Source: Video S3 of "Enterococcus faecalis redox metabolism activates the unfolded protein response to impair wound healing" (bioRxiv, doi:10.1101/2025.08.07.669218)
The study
The authors examine how the bacterium E. faecalis affects stress responses and wound repair in mammalian skin cells, using mouse wounds, cultured cells and bacterial mutants.

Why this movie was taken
It is an in vitro scratch wound assay on human HaCaT keratinocytes. Confluent monolayers were scratched with a pipette tip, then infected for 3 h at 600 bacteria per cell, washed, and kept in medium with antibiotics (gentamicin-penicillin) at 37°C, 5% CO2. Three labelled panels, side by side: left, Uninfected; middle, Infected (wild-type strain OG1RF, by the paper's text); right, ΔEET (infected with a mutant lacking the whole extracellular electron transport operon). Brightfield, 10x objective, no fluorescent marker; grey tones only. The methods give one image every 30 min for 45 h after the wash, but the exact span shown in this file is not stated. No clock or scale bar is seen in the supplied frames. Many of the file's frames are repeats.

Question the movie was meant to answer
How do the scratch edges and the cells behave over time in each of the three conditions, and do the conditions differ?

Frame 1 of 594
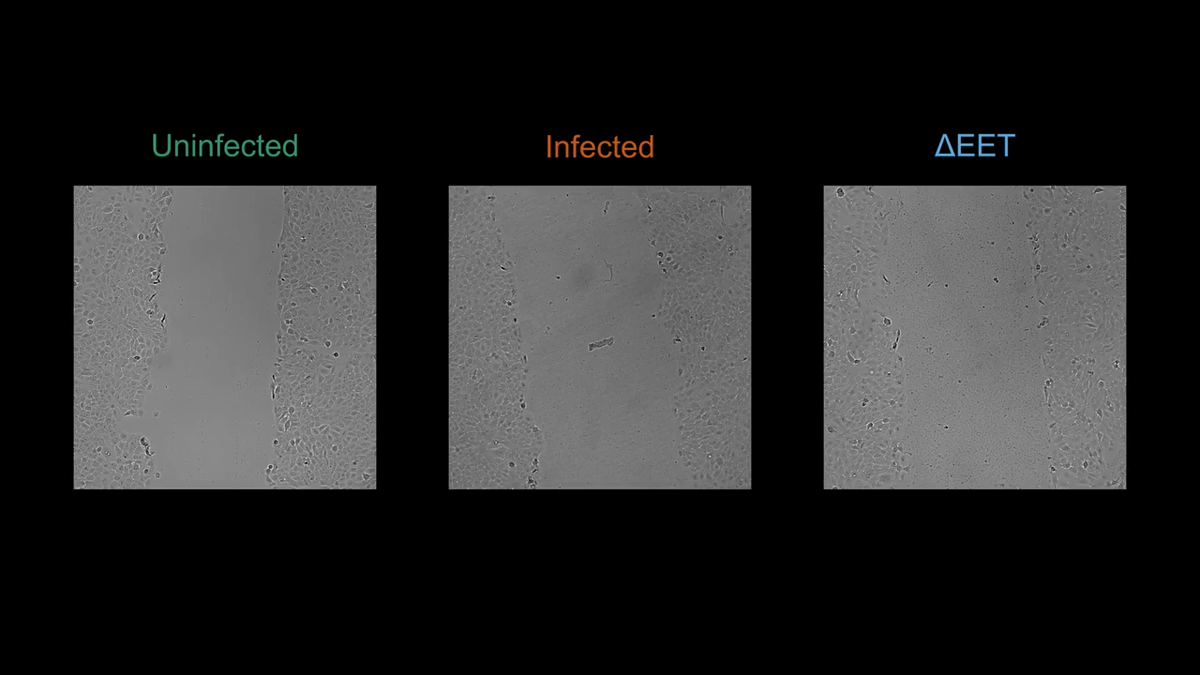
HaCaT keratinocytes form a sheet held together by cell-cell junctions and anchored to the substrate by integrins. In such sheets, a scratch frees one side of the border cells, which normally extend Rac- and Arp2/3-driven lamellipodia and crawl into the gap, pulling followers along through their junctions while division adds cells behind. The experiment asks whether three hours with E. faecalis impairs this response, and whether any effect needs extracellular electron transport, by which the bacterium passes electrons from its membrane to outside acceptors. That respiration can yield reactive oxygen species, a plausible stress on the host cells. Antibiotics now restrain the bacteria, so later differences would largely reflect what the infection has already done to the keratinocytes.

In all three conditions closure has barely begun, if at all: packed sheets flank an open gap with no broad protrusions resolved. Dark, crumpled cells along the margins are probably damaged by the tip. The infected sheets are still attached and largely continuous, so the bacteria have not destroyed them. Fine specks cover the ΔEET gap, possibly residual bacteria or debris; brightfield cannot tell. The uninfected gap starts narrower, about two-fifths of the field against nearly half in the others, so edge advance will be a fairer comparison than time to closure.

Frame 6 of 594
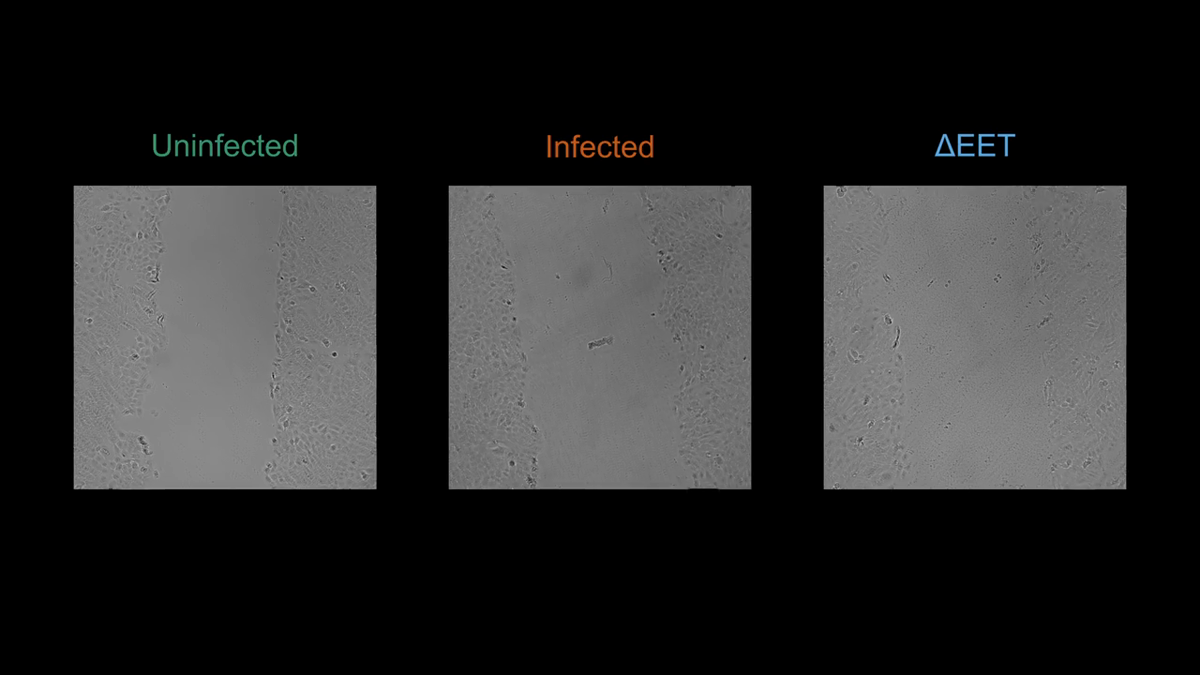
The border keratinocytes have not yet turned their free edge into measurable advance in any condition. Both margins of each wound hold essentially their starting positions, and in the wild-type-infected sheet the dark, damaged cells still mark the same border, with no broad lamellipodia ahead of them. Cell outlines inside the sheets change slightly, so small shape changes or local jostling may be under way, but this is not directed migration into the gap.

A lag like this is expected: in other scratched epithelia, border cells first reseal damage, then polarize Rac activity and build new adhesions before pulling followers. Because the uninfected cells are equally still, the infected cells' stillness is not yet evidence of impairment. All three panels look softer because this frame blends the first and second images while the fields shift slightly, so the paler outlines and specks in ΔEET do not show cell flattening or bacterial clearance.

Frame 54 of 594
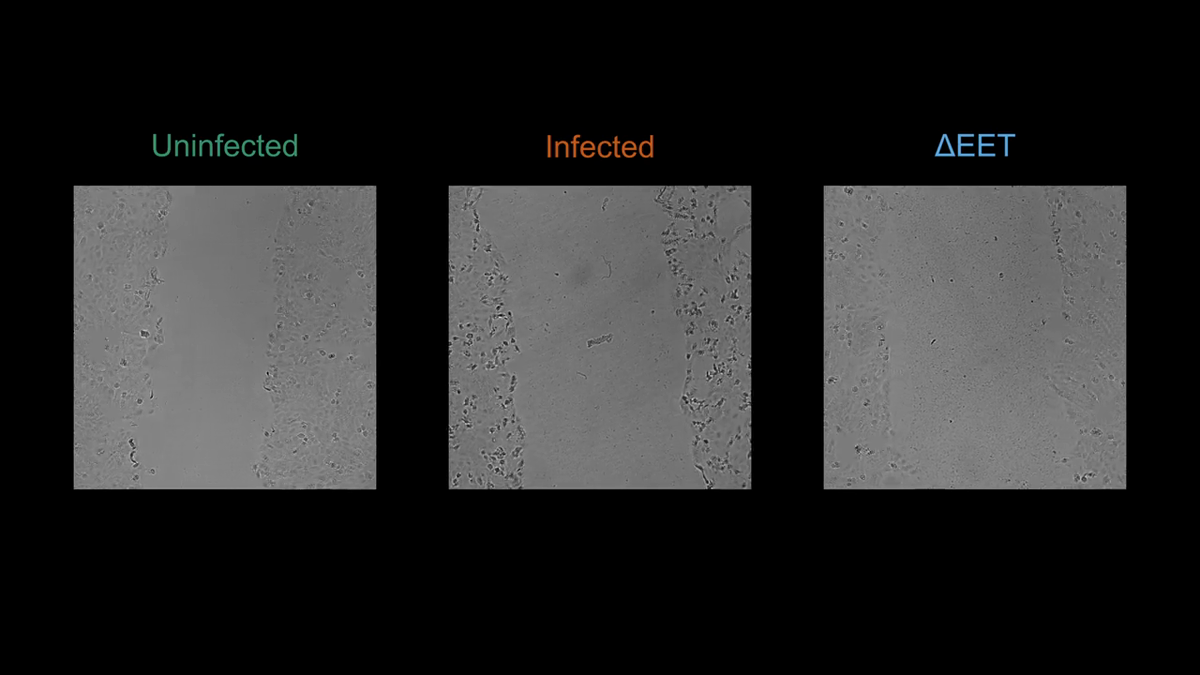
The wild-type-infected keratinocytes are losing their sheet organization instead of starting to migrate. Many cells on both flanks have become dark, compact and angular, some joined in thin strands beside smooth, apparently bare patches, and both margins have drawn back, widening the gap by roughly a tenth. This suggests cell contraction, weakened junctions and partial detachment, probably from infection injury that outlasts the antibiotic wash. Brightfield cannot tell death from reversible stress rounding.

The ΔEET margins pull back about as far, on both flanks. A smooth, speck-free strip now separates the border from the speckled gap, while the specks themselves stay put; it occupies ground the border cells covered at the start, so it is vacated substrate. Yet these sheets stay largely continuous and only scattered cells darken. In this field, then, losing the operon spares cell-cell cohesion but not the early retreat of the edge, which may have a different cause.

Uninfected cells have kept a cohesive sheet and advanced only locally, mainly along the lower right margin, while the lower left border has drawn back slightly. Scattered rounded cells could be dividing or dying.

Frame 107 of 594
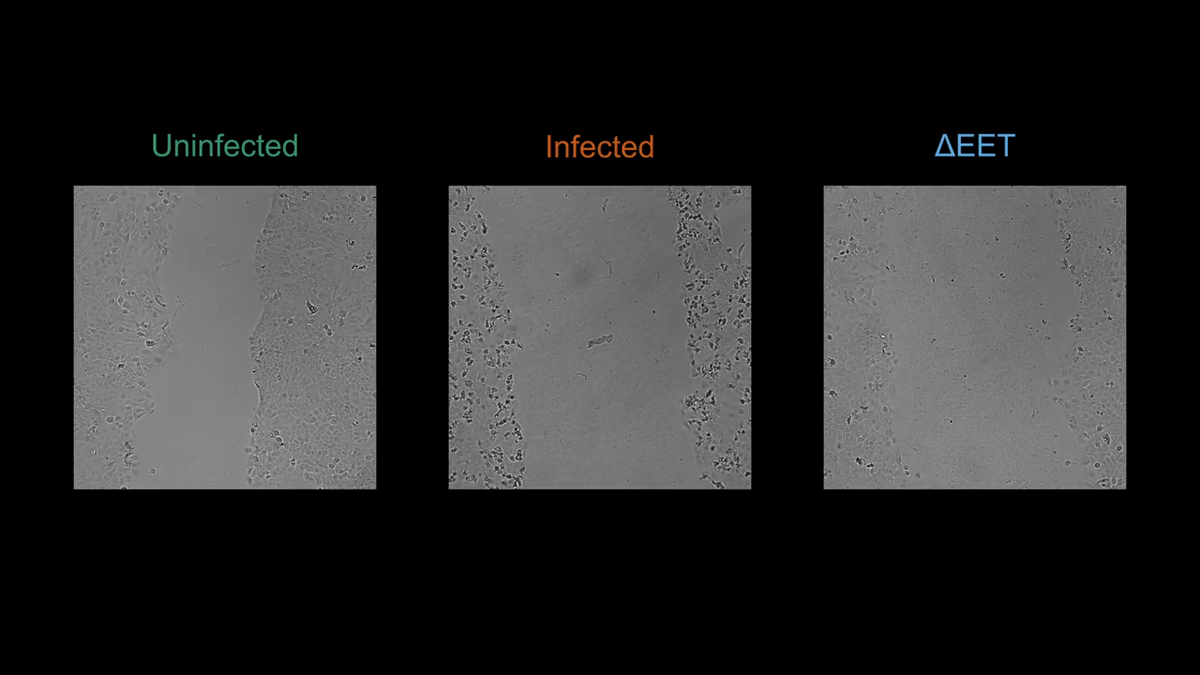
The uninfected keratinocytes have begun closing the wound as a coordinated sheet, but unevenly. The right flank has pushed forward along most of its length with a smooth, unbroken front and tightly packed cobblestone cells behind, as expected when intact junctions let border cells pull followers. The left border has barely moved, and its lower part still lies behind where it began.

The wild-type-infected keratinocytes have gone the other way. The angular cells and strands seen earlier are now mostly rounded, granular bodies, singly or in clumps, and the upper right margin has drawn back further. This progression probably reflects loss of cell-cell and integrin adhesion, and likely death in many cells, although brightfield cannot confirm death.

The ΔEET cells have not rounded up: most remain spread and joined, with only scattered dark cells. Their left border has edged slightly into the speck-free strip, but the middle of the right border has drawn back further, so the gap is still wider than at the start, by about as much as in the wild-type-infected wound. Losing the operon thus appears to preserve the sheet, while the switch from retreat to advance is delayed and reaches the left flank first.

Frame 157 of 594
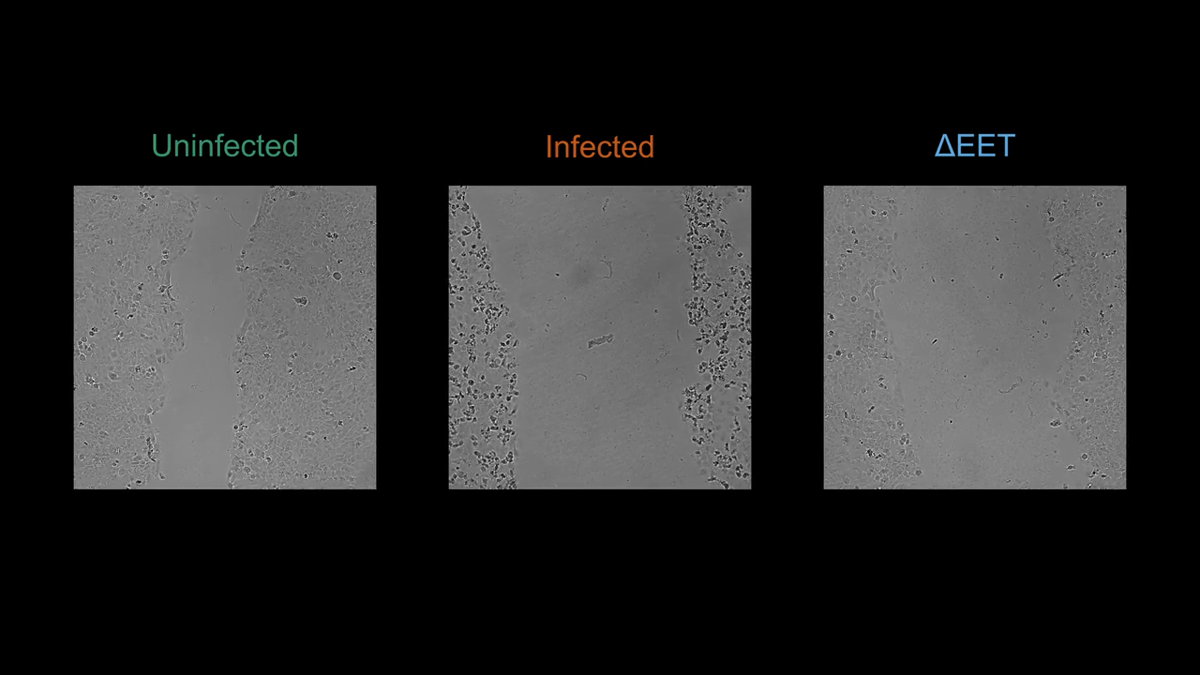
The uninfected keratinocytes are now closing the wound from both sides. The left border, nearly still before, has joined in, and the right front has pushed on, so the gap has shrunk by roughly a third since the last note and is now about half its starting width. Followers move too: a dark clump well behind the right front, apparently the same one as before, has shifted gapward but less far than the front. This fits border cells pulling a coupled sheet that spreads as it advances; division could add cells, but its contribution cannot be judged here.

The wild-type-infected keratinocytes show no recovery. They remain rounded and clumped, no front forms, and the margins are almost unchanged apart from a little more draw-back at the upper right. Persistence this long makes reversible stress rounding less likely and supports lasting injury or death.

The ΔEET left sheet has advanced modestly with a continuous front, while the right has stopped retreating but gained little so far. These cells therefore retain both cohesion and some directed migration, but remain slower than uninfected ones, probably through residual EET-independent injury.

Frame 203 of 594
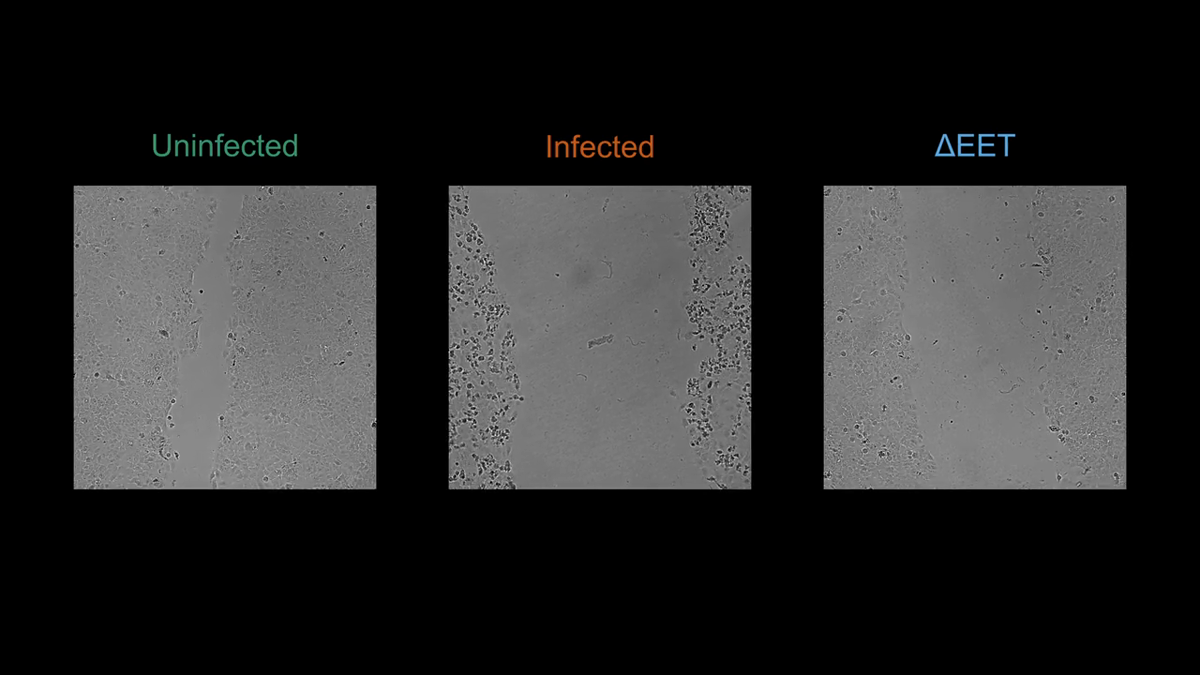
The uninfected keratinocytes are finishing closure from both sides, fastest in the upper wound, where both fronts have advanced and left only a narrow strip of bare substrate; the lower gap remains wider. The cells behind still form an unbroken mosaic, so the coupled sheet spreads without tearing. Small dark, rounded cells now sit along the lower margins, probably dead or detaching cells, though division rounding is possible.

The ΔEET sheets have gained speed. The right border, nearly still before, now advances along most of its length, and the left front has moved further with its cells still joined. Together they cover at least as much new ground as the uninfected fronts did over this interval, so my earlier "slower" now looks more like a delayed start. Recovery from initial injury could explain this, although the right edge is faint.

The wild-type-infected keratinocytes remain mostly rounded and clumped, with no advancing front, so lasting loss of collective migration still fits best. One thin, spread cell has nevertheless appeared on bare substrate beyond the lower right margin and changes shape from image to image, as a crawling cell does. At least one cell there probably survives and can re-spread.

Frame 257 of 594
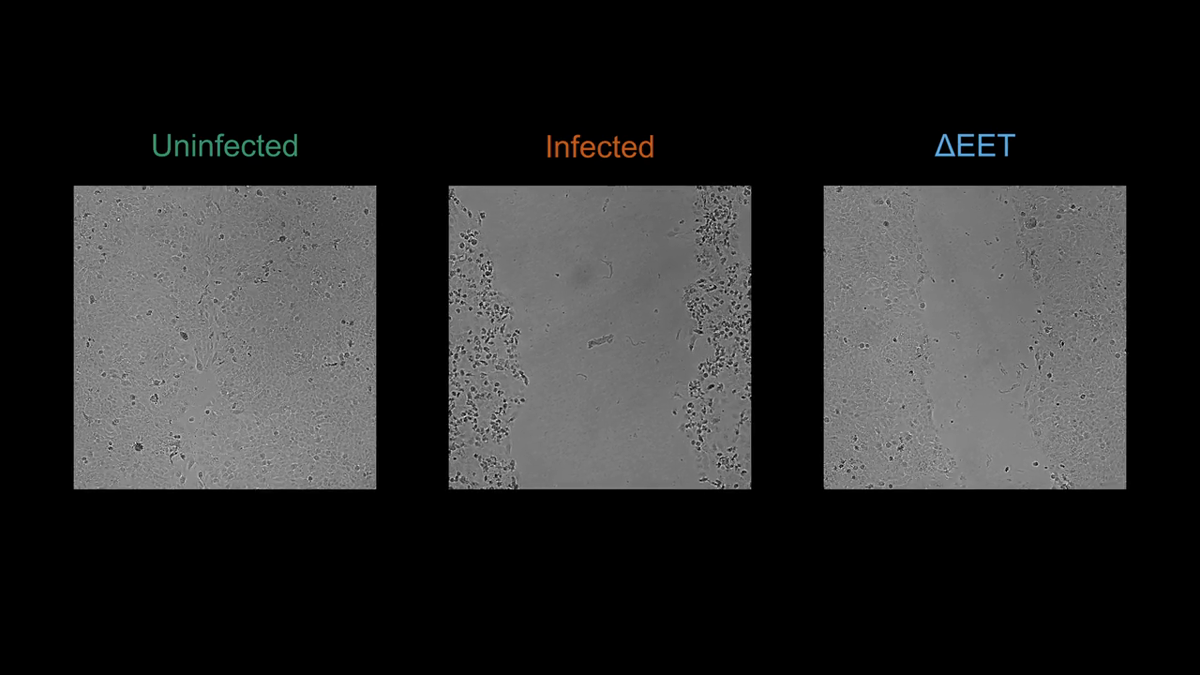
The uninfected keratinocytes have nearly restored a continuous sheet: the two fronts have met along the upper and middle wound, leaving only a small smooth patch, probably bare substrate, lower down. Cells at the meeting line are elongated while those behind remain tightly packed. Known contact inhibition would now suppress protrusion and let junctions re-form across the seam, though brightfield cannot show junctions.

The ΔEET sheets keep closing from both sides, shrinking the gap by roughly a fifth. The right border, especially its lower part, has caught up with the left, its cells spreading toward debris that stays in place on the substrate. This supports delayed but real migration.

The wild-type-infected keratinocytes are still mostly rounded and separated, but the single spread cell has been joined by a few more spindle-shaped cells at or just beyond the right margin, and the left border bulges slightly gapward midway down. The cell seen earlier keeps rounding, stretching and turning, which drift alone would not explain. Lasting injury therefore does not apply to every cell: some survivors are probably re-spreading individually, without a cohesive sheet to pull.

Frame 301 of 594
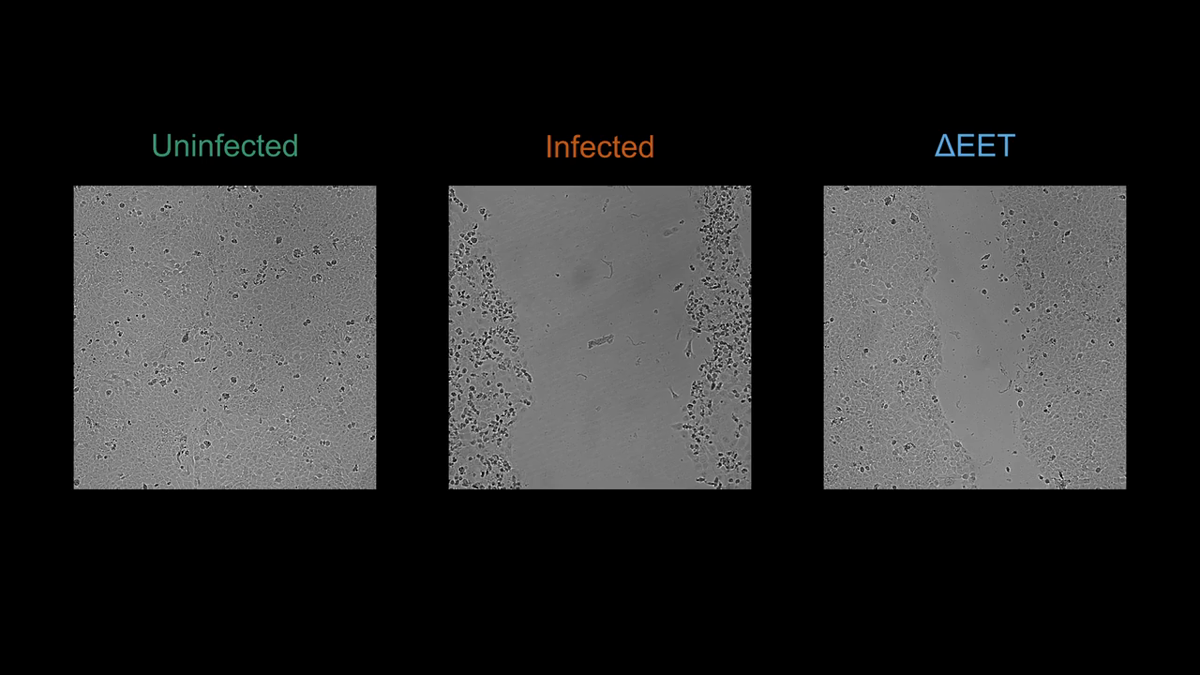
The uninfected keratinocytes have restored a continuous sheet: the last bare patch is filled with packed cobblestone cells, and only a faint line marks where the fronts met. Dark, rounded cells, often in pairs or clumps, are now more obvious across this sheet. They could be mitotic, or dying cells shed from a crowded layer, as in other epithelia; sharper focus may inflate their number.

The ΔEET sheets keep advancing from both sides, narrowing the gap by roughly a quarter overall and about a fifth in its middle. The right front has moved at least as far as the left and has reached debris that lay ahead of it, so cells are crawling over fixed substrate. Loose rounded cells near this border have not stopped it.

Among the wild-type-infected keratinocytes, two cells along the right margin are now stellate, with thin processes, which strengthens the case that a few survivors re-spread. They have not rebuilt a front: most cells remain rounded, the upper right margin lies further back than before, and the gap is still wider than at the start.

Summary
Scratched keratinocytes close a gap by crawling as a junction-coupled sheet. No clock is visible. New images stop by about frame 301, and the picture is then frozen to the end. The file holds about 49 images, so at the stated 30 min each it covers about 24 h after the wash, not 45 h; frame 54 would be about 4 h, frame 107 about 9 h and frame 203 about 17 h.

Uninfected cells lagged, then advanced unevenly. The right flank led at frame 107 and both flanks moved by frame 157, when the gap was about half its starting width. The fronts met along most of the wound by frame 257, and the sheet was continuous by frame 301.

Wild-type-infected sheets looked largely intact at frames 1 to 6. Their cells were contracted, with margins drawn back, by frame 54 and mostly rounded by frame 107. Their gap was still wider than at the start at frame 301, with only a few spindle or stellate cells at its edge.

ΔEET margins drew back about as far as wild-type ones through frame 107, but the sheets stayed cohesive. The left front had turned to advance by frame 107 and the right between frames 157 and 203, leaving roughly half the starting gap at frame 301.

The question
The conditions differ: uninfected edges close, wild-type-infected edges retreat and their cells round up, and ΔEET edges retreat first, stay cohesive and then advance. The movie answers this clearly for the wild type, with frames 54, 107 and 301 showing sheet collapse without closure. For ΔEET it answers partly: frames 157 to 301 show real migration, but the images end before closure. Starting gaps differed, focus varied, some frames blend two images, and each condition is one field. In the paper's Video S4, a vehicle-treated ΔEET field also closed late but drew back little, so the size of the early retreat varies. The contrast supports a role for the EET operon in the injury. It does not identify the molecule responsible, prove death, or exclude other effects of the deletion, such as lower bacterial numbers during infection.

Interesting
1. Wild-type-infected cells collapsed only after the wash, mostly within about 4 h. Injury may be latent, or surviving intracellular bacteria may sustain it: in HaCaT cells some E. faecalis survive gentamicin and penicillin inside the cell to 24 h (PMC9017951). The delay is fairly certain, its cause unknown. The paper's Video S6 shows catalase-treated wild-type-infected sheets advancing, which points to peroxide but not to when it acts. Test: add catalase before or only after the wash, image viability and oxidant reporters, and count intracellular bacteria.

2. Edge retreat and sheet collapse came apart. ΔEET margins retreated like wild-type ones, then closed about as fast as uninfected sheets had. EET-independent stress may delay polarization without breaking junctions or lowering crawling speed. Confidence is moderate, because the edges were faint and gap widths differed. Test: track edges in replicate, equal-width wounds, with a complemented strain, heat-killed bacteria and a range of doses.

3. A spread, shape-changing wild-type-infected cell appeared beyond the margin by frame 203, and a few more spindle or stellate cells by frames 257 to 301. They may be survivors re-spreading without neighbours, perhaps less exposed to bacteria. Confidence is moderate, since shape changes argue against drift but only a few cells were seen. Test: track labelled cells with a death dye and fluorescent bacteria, then stain E-cadherin and focal adhesions.

